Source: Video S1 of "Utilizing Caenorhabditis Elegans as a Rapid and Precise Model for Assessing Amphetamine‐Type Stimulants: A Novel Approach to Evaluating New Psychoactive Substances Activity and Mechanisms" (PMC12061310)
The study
The authors put C. elegans into solutions of amphetamine, methamphetamine, MDA, MDMA and related compounds and score how the animals swim, in wild type and in neurotransmitter-related mutants.

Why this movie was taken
It is an example recording of the swimming assay with amphetamine. Day-1 adult worms were moved into 10 mM amphetamine solution and filmed. The strain is not stated for the movie; it is probably wild-type N2. In the assay, 8–12 worms are placed in 20 µl of 200 mM sucrose with 1% DMSO and drug. Single view, no fluorescent marker; worms appear as dark lines on a blue background. No untreated control is seen in the two frames supplied. Stated recording 10 min continuous, shown at 30x speed; no clock or scale bar visible in those frames.

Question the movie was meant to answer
How do the worms move in this solution, and does their movement change over the recording?

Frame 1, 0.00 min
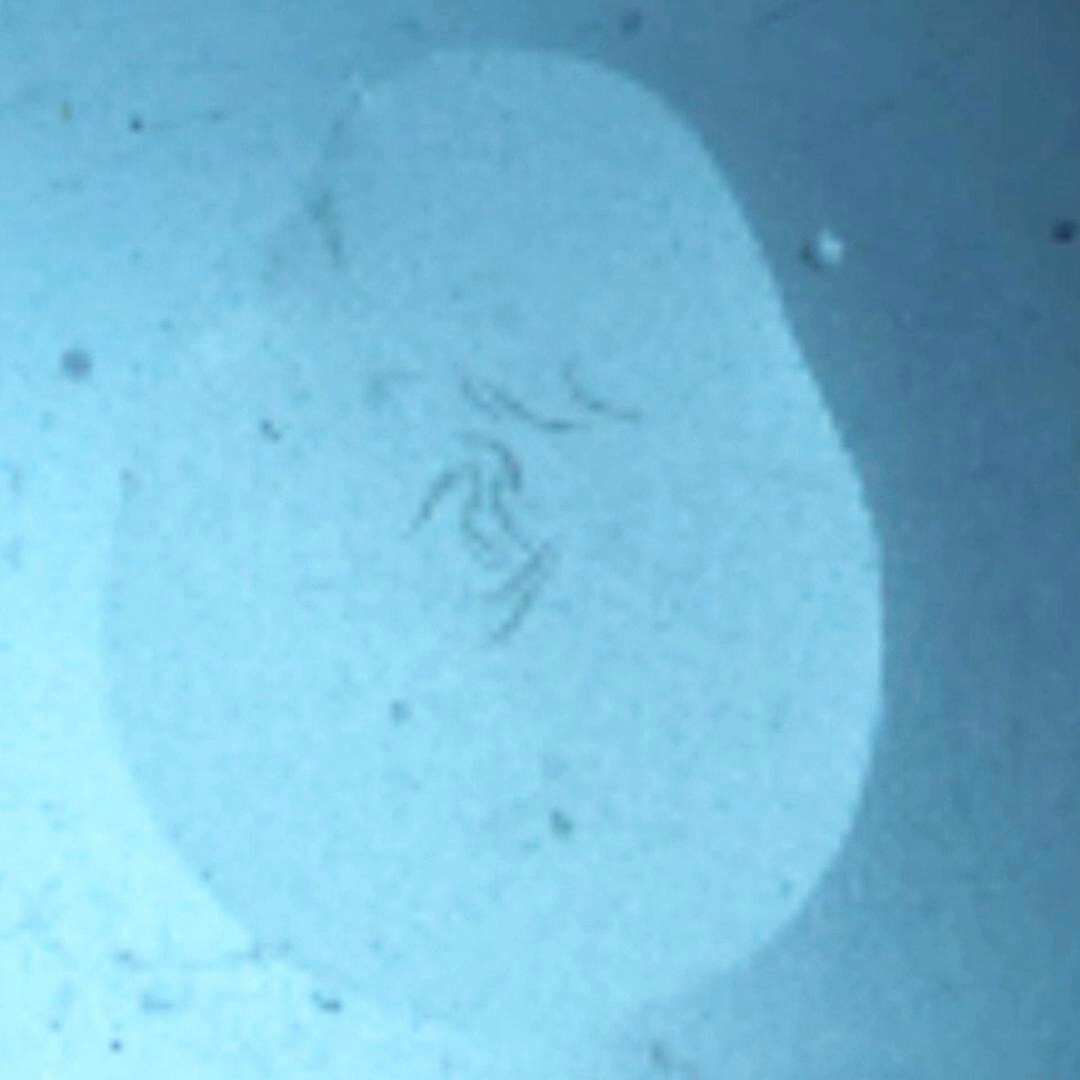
About eight to ten adult worms share a drop of sucrose solution, and their swimming is the readout of a small neuromuscular circuit. Body-wall muscle runs in dorsal and ventral strips; cholinergic motor neurons contract one side while GABAergic neurons relax the other, and in liquid this alternation normally throws the body into C-shaped bends, roughly one to two per second. Dopamine restrains the circuit, partly through the D2-like receptor DOP-3 on motor neurons, and the transporter DAT-1 normally clears it.

The experiment adds amphetamine, probably 10 mM. In earlier work amphetamine drove dopamine out through DAT-1 and caused swimming-induced paralysis within minutes; it can also act on other amine targets, including the tyramine-gated channel LGC-55. The movie tests whether swimming slows, stops or changes form.

At this point the worms lie close together near the middle of the drop, probably because they were transferred together and have not dispersed. Most hold curved bodies, several in shallow arcs and some in tighter or more sinuous bends where neighbours overlap. This mix of postures fits animals caught at different phases of swimming, but a still cannot separate active bending from held posture, so whether the drug has already acted remains open.

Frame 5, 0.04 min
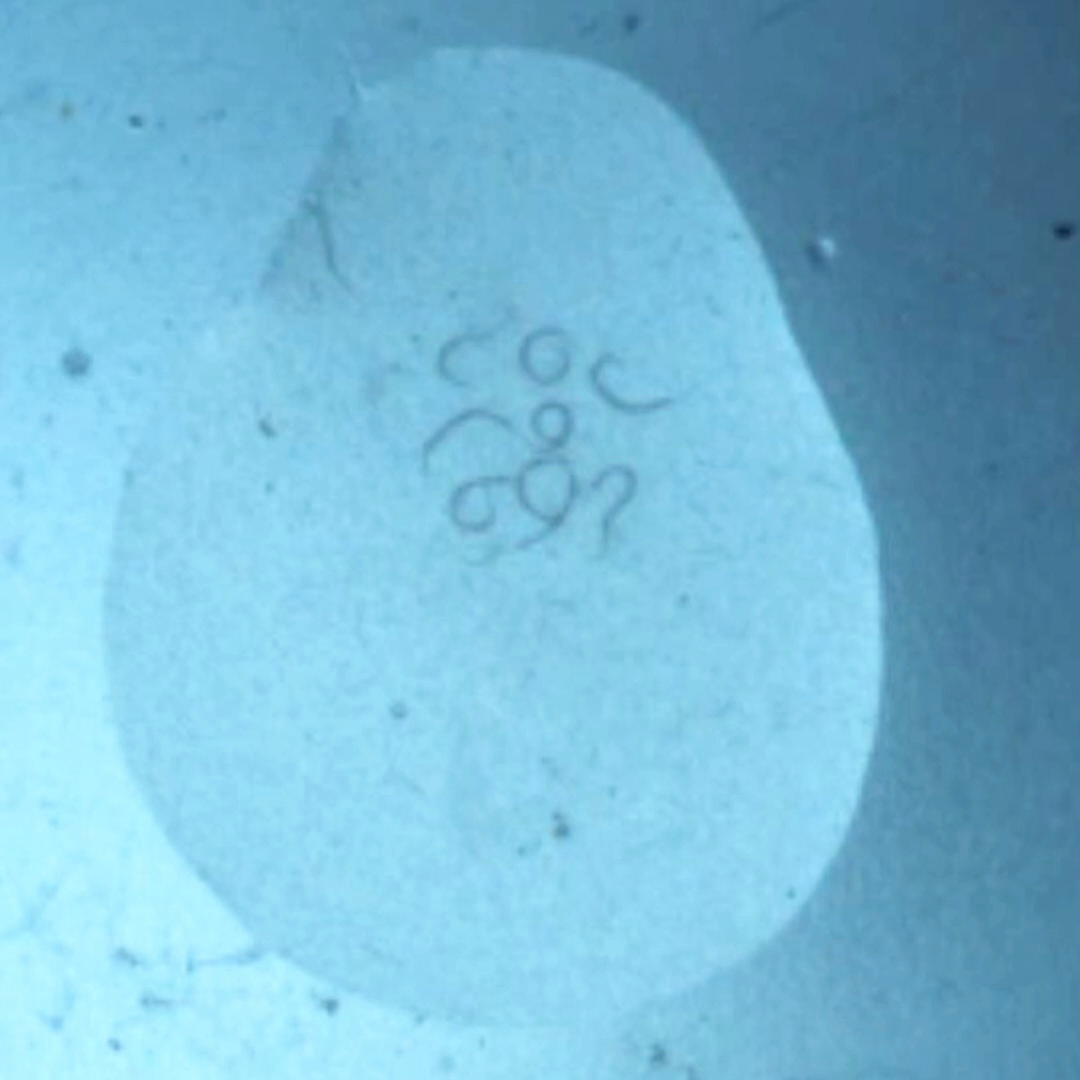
The worms are shown with strongly contracted body-wall muscle: the shallow arcs of the first view are replaced by C-shapes, hooks and near-complete rings. This is probably a cut between two moments and not one continuous movement, because the group does not change at all in the opening views and then every animal is redrawn at once. The two views therefore cannot show which posture came first, or whether the animals were paralysed at the start.

A C-shape fits an ordinary swimming bend, but a ring means muscle on one side is shortened along nearly the whole body while the other side lengthens. Ordinary swimming bends rarely close that far, and several animals are ringed or hooked together. One guess is that released amines weaken inhibition on one side; in escape turns, tyramine acting through SER-2 on GABAergic neurons helps worms bend deeply (PMC3614513). A reaction to handling could also contribute, and no control is shown.

Roughly eight worms are grouped, less overlapped than before. Bend rate cannot be measured, and nothing here shows whether the coils are held.

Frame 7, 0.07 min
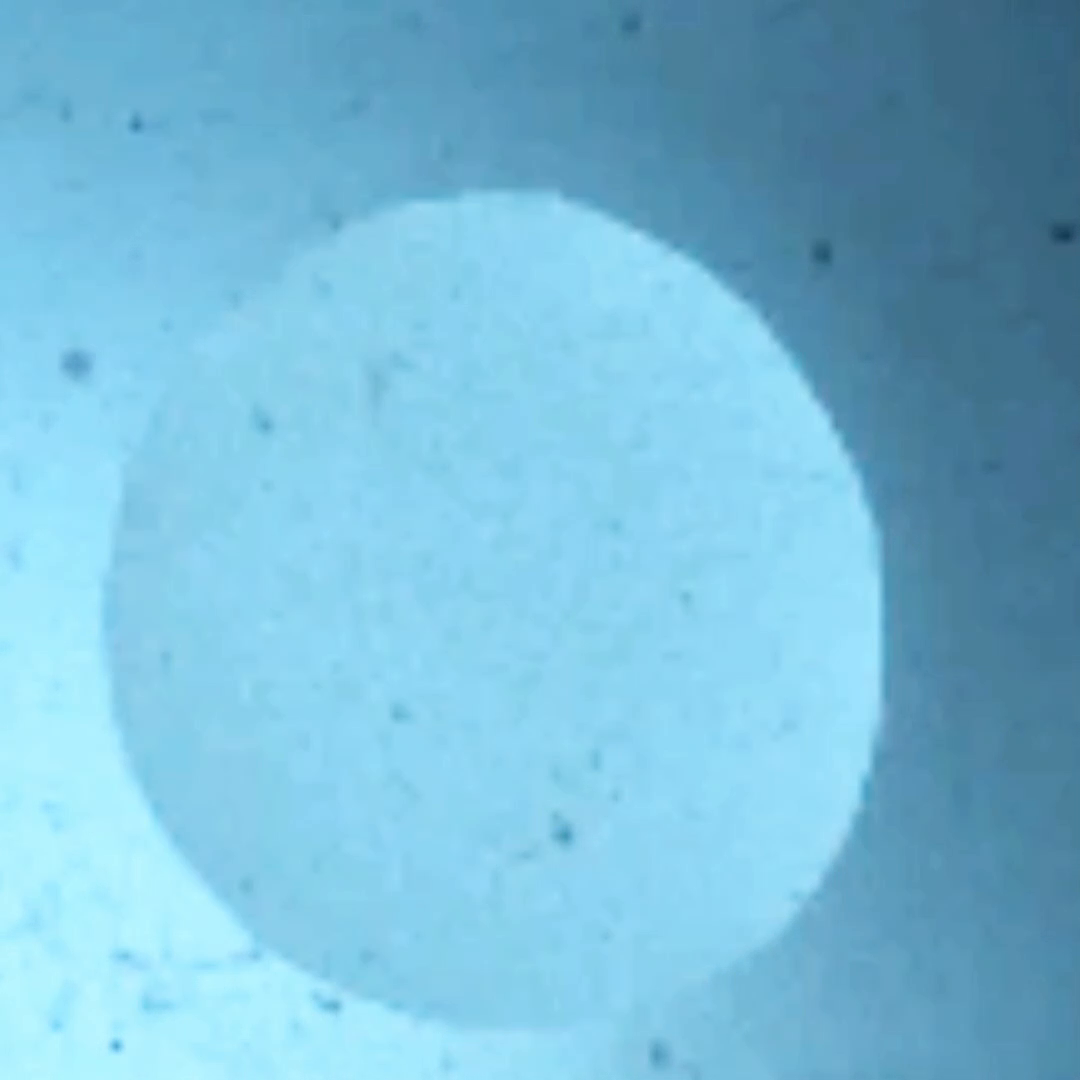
No worm behaviour can be read here, because no animal can be made out in the drop. Adult worms cannot dissolve this quickly, and surface tension normally holds swimming worms inside a small drop. An escape or death of the whole group is therefore very unlikely, and paralysed worms would still be visible as dark bodies. The specks in and around the drop keep their places, so this is probably the same dish at another moment.

The drop is also rounder and lacks its earlier upper extension. My guess is that this is the drug drop before the worms went in, and that their transfer stretched its edge and added a little fluid. The movie would then have opened with a preview and now be starting the recording; removal of the worms is a less likely alternative.

If so, both the shallow arcs and the coils seen so far belong to some later time in the drug, and neither gives a baseline.

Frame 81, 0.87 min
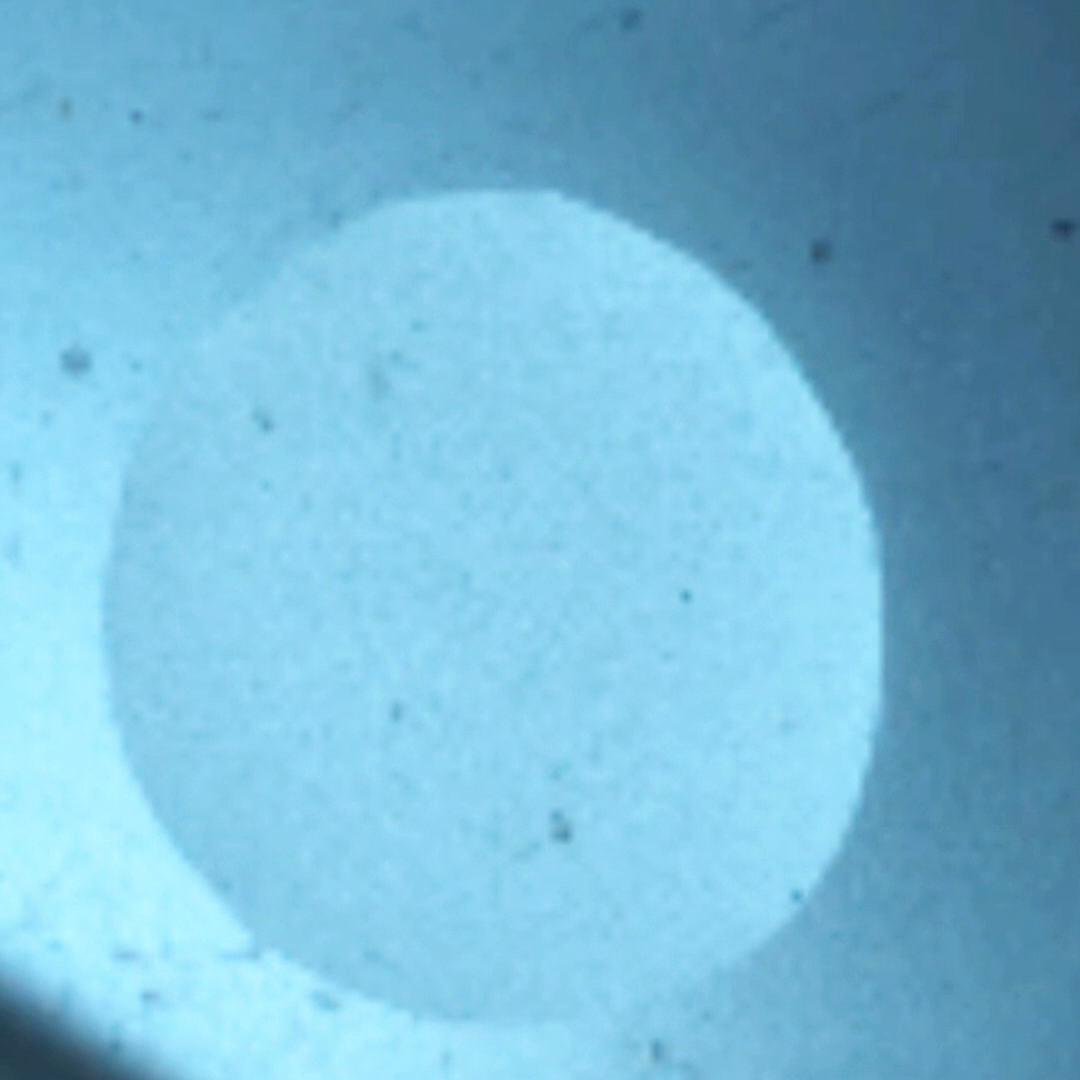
No worm has yet entered the drop, so no nervous system here is exposed to the drug. The empty liquid keeps the same outline for about 0.8 min, and nothing in it bends or travels; worms that were merely paralysed would still show as dark bodies.

What is new is a dark, blurred, smooth-edged object at the lower-left edge of the view, present only in the latest frame. It is far wider than an adult worm and out of focus, so it is probably a tool or hand above the dish, about to deliver the animals. This supports the earlier guess that the drop was filmed before transfer and that the opening worm views were a preview, though the transfer itself is not yet seen.

If so, drug exposure starts at transfer, not at time zero. Amphetamine must then cross the cuticle or be swallowed before it can act on amine neurons, so behaviour just after transfer would be the nearest thing to a baseline.

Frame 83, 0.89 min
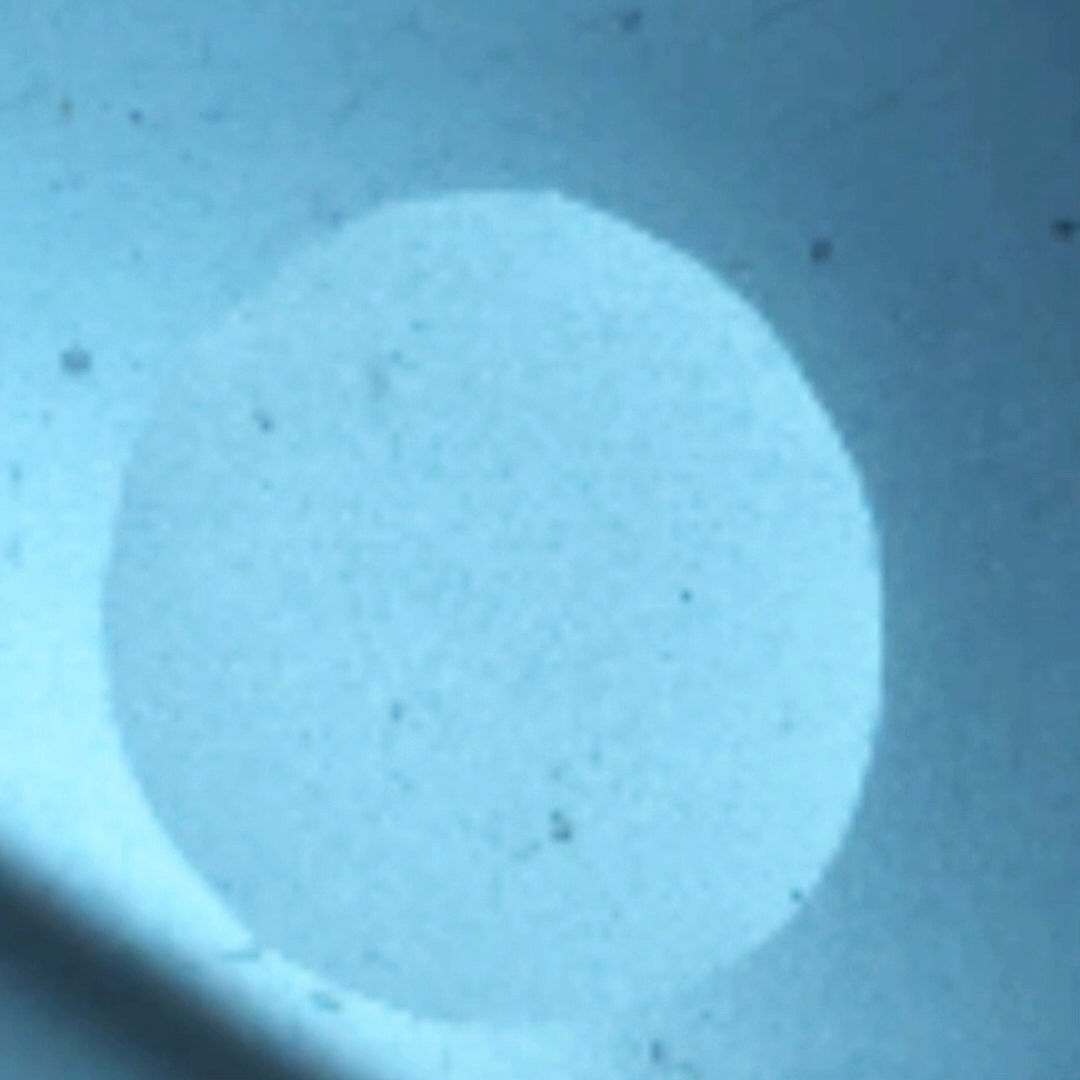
The drop still holds no worms, so drug exposure has not begun and there is no behaviour to read. The blurred object has moved further in and now shows as a straight-sided, rod-like band with a paler interior, which supports a hand-held tool such as a worm pick or pipette rather than anything alive. It has not visibly touched the liquid: the drop's outline and the specks inside it are unchanged.

If it is carrying the worms, their first task on entering the drop will be to switch gait. In earlier work, serotonin promoted the change from crawling to swimming, while dopamine was needed to return to crawling. An amphetamine that releases dopamine could therefore disturb gait as well as slow it, so the first bends after transfer, before much drug has entered, will matter most as a reference.

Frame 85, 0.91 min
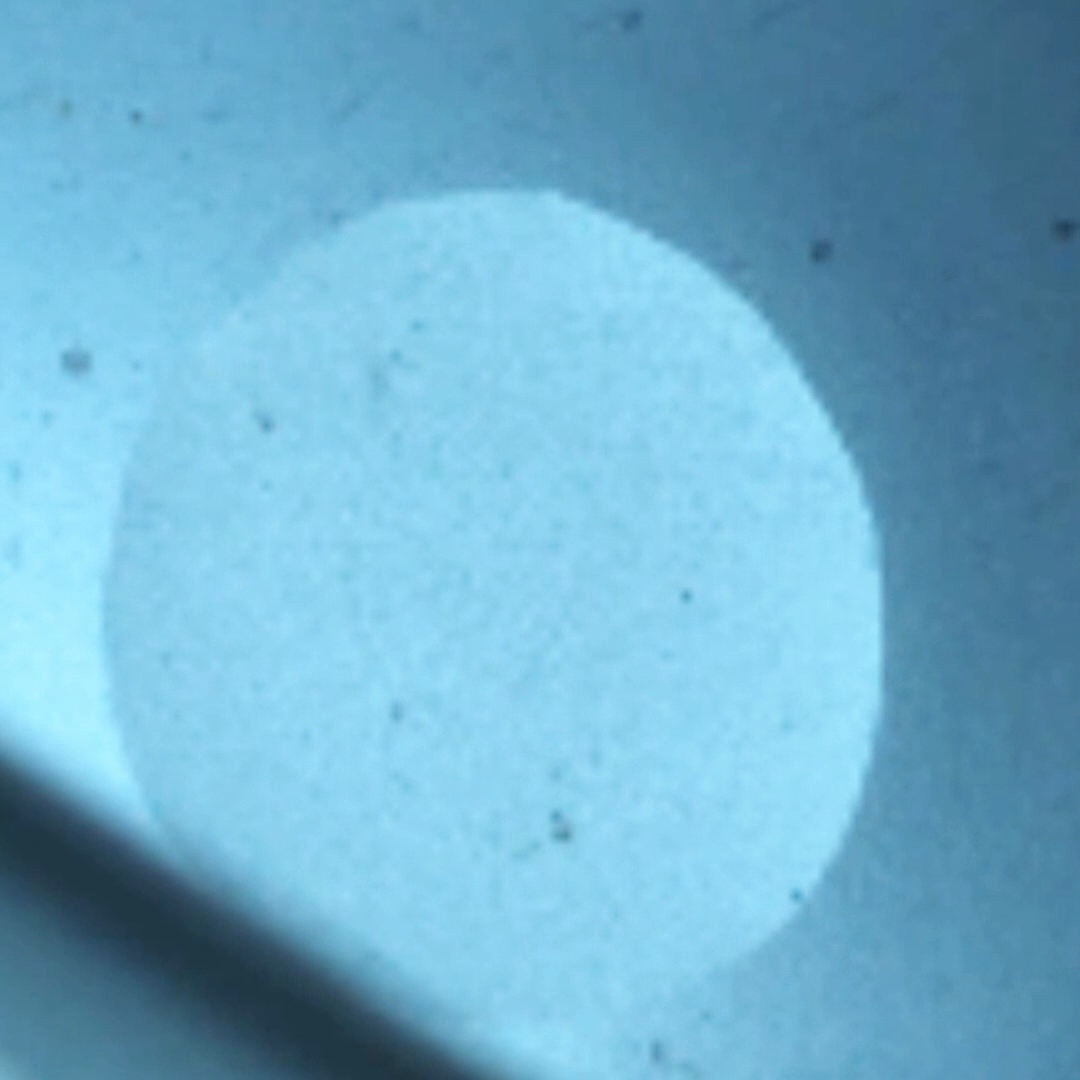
No worm is yet visible in the drop, so the system has not changed and drug exposure cannot be shown to have begun. The tool now lies across the lower-left margin of the drop in projection, but it is still blurred, which places it above the liquid. The rest of the drop's outline is unbent and its specks have not shifted, whereas a tip dipping in or an added volume of fluid would probably disturb one or both. The tool hides a small part of the drop, so an animal just released beneath it could be missed.

If the animals are being carried on the tool, they are probably still out of the drug solution, with their dopamine and tyramine signalling not yet altered by it. Handling itself is a mechanical stimulus, and touch is known to trigger escape movements in worms, so the first bends after release may mix arousal with the start of swimming.

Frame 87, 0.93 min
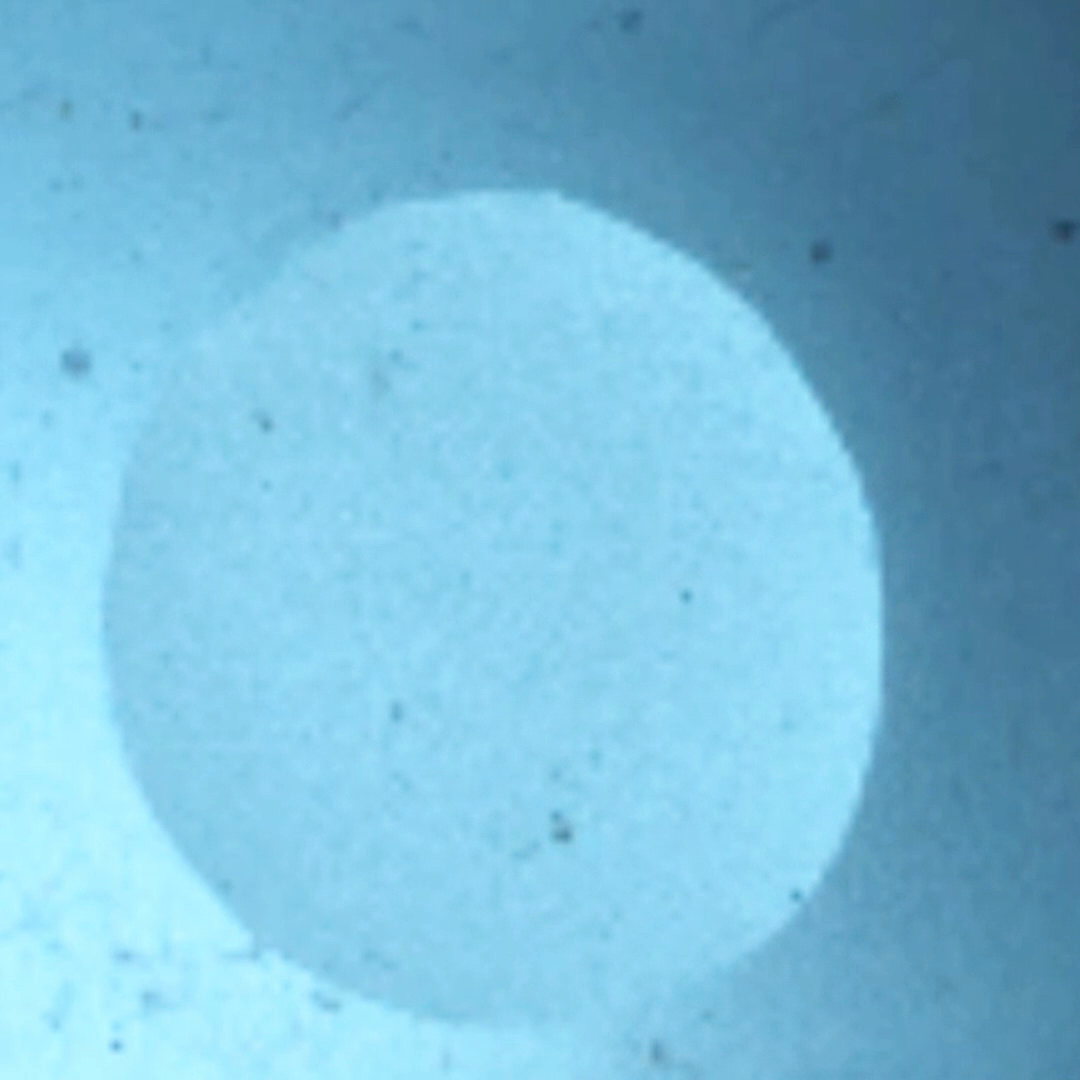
No worm was left in the drop, so amphetamine exposure still has not begun and there is no swimming to score. The tool has gone from view, and the part of the drop it had covered contains no dark, worm-length body. That settles the earlier worry that an animal had been released beneath it. The drop's outline and the specks inside it are also unchanged, so this pass probably added no fluid and did not dip into the liquid.

My earlier guess that the tool was about to deliver the animals is not supported by this pass; it may have been a positioning move or a failed attempt, with transfer still to come. Wherever the worms are now, this drop cannot yet be altering their dopamine or tyramine signalling, and the drug clock should start only when bodies first appear in the liquid.

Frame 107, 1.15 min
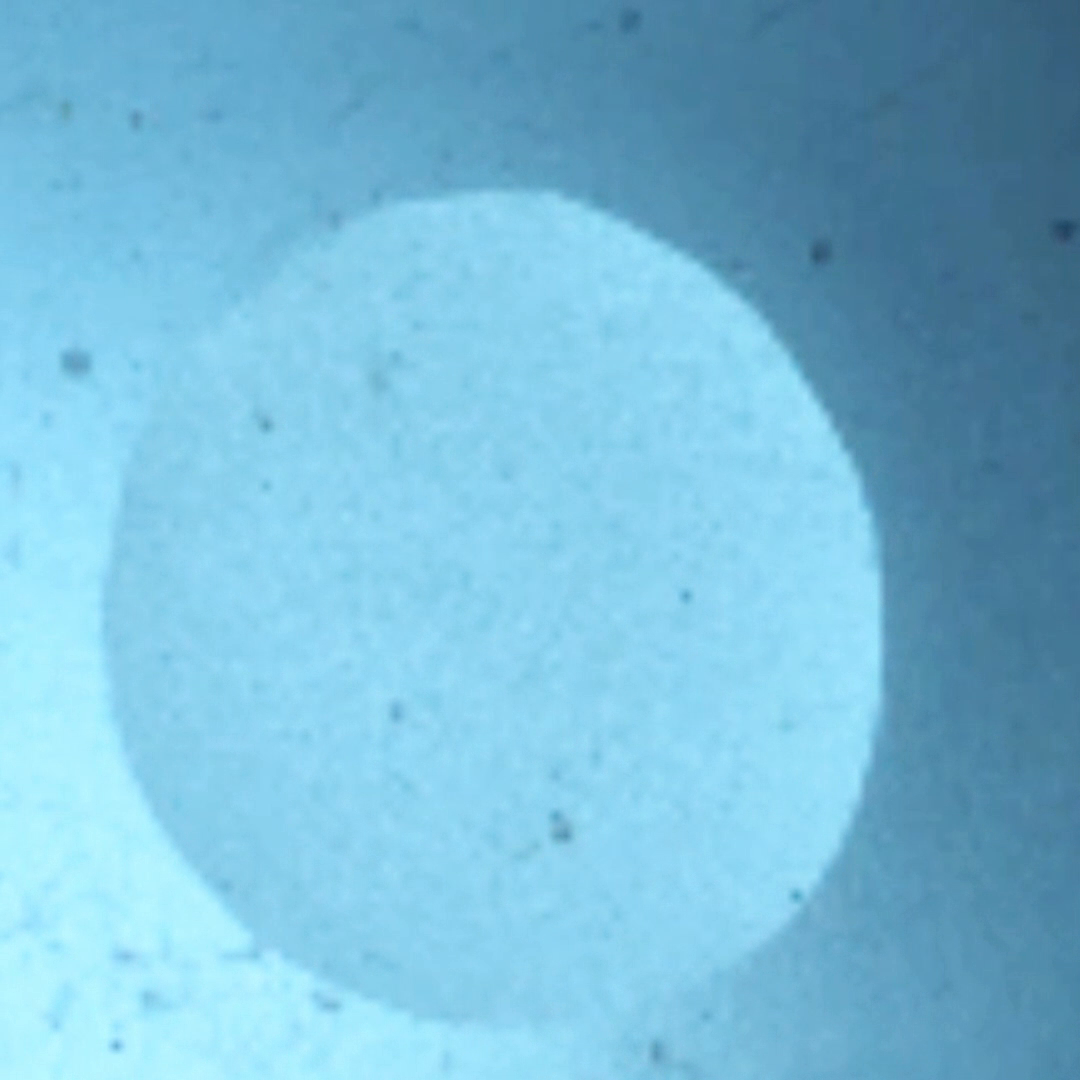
The drop still contains no worms, so nothing here is yet responding to amphetamine. Over about 0.2 min no dark, worm-length body appears in the liquid or at its margin, and the specks inside keep their positions. Nothing stirs the fluid as swimming adults would, so this is still a wait before transfer rather than a paralysed group.

The drop's outline also holds steady, giving no sign of marked drying. That matters for the animals to come, because water loss would concentrate both the drug and the sucrose, and a hyperosmotic solution can itself shrink worms and slow them. The evidence is limited, though: a drop whose edge is pinned to the surface can lose height without its outline changing.

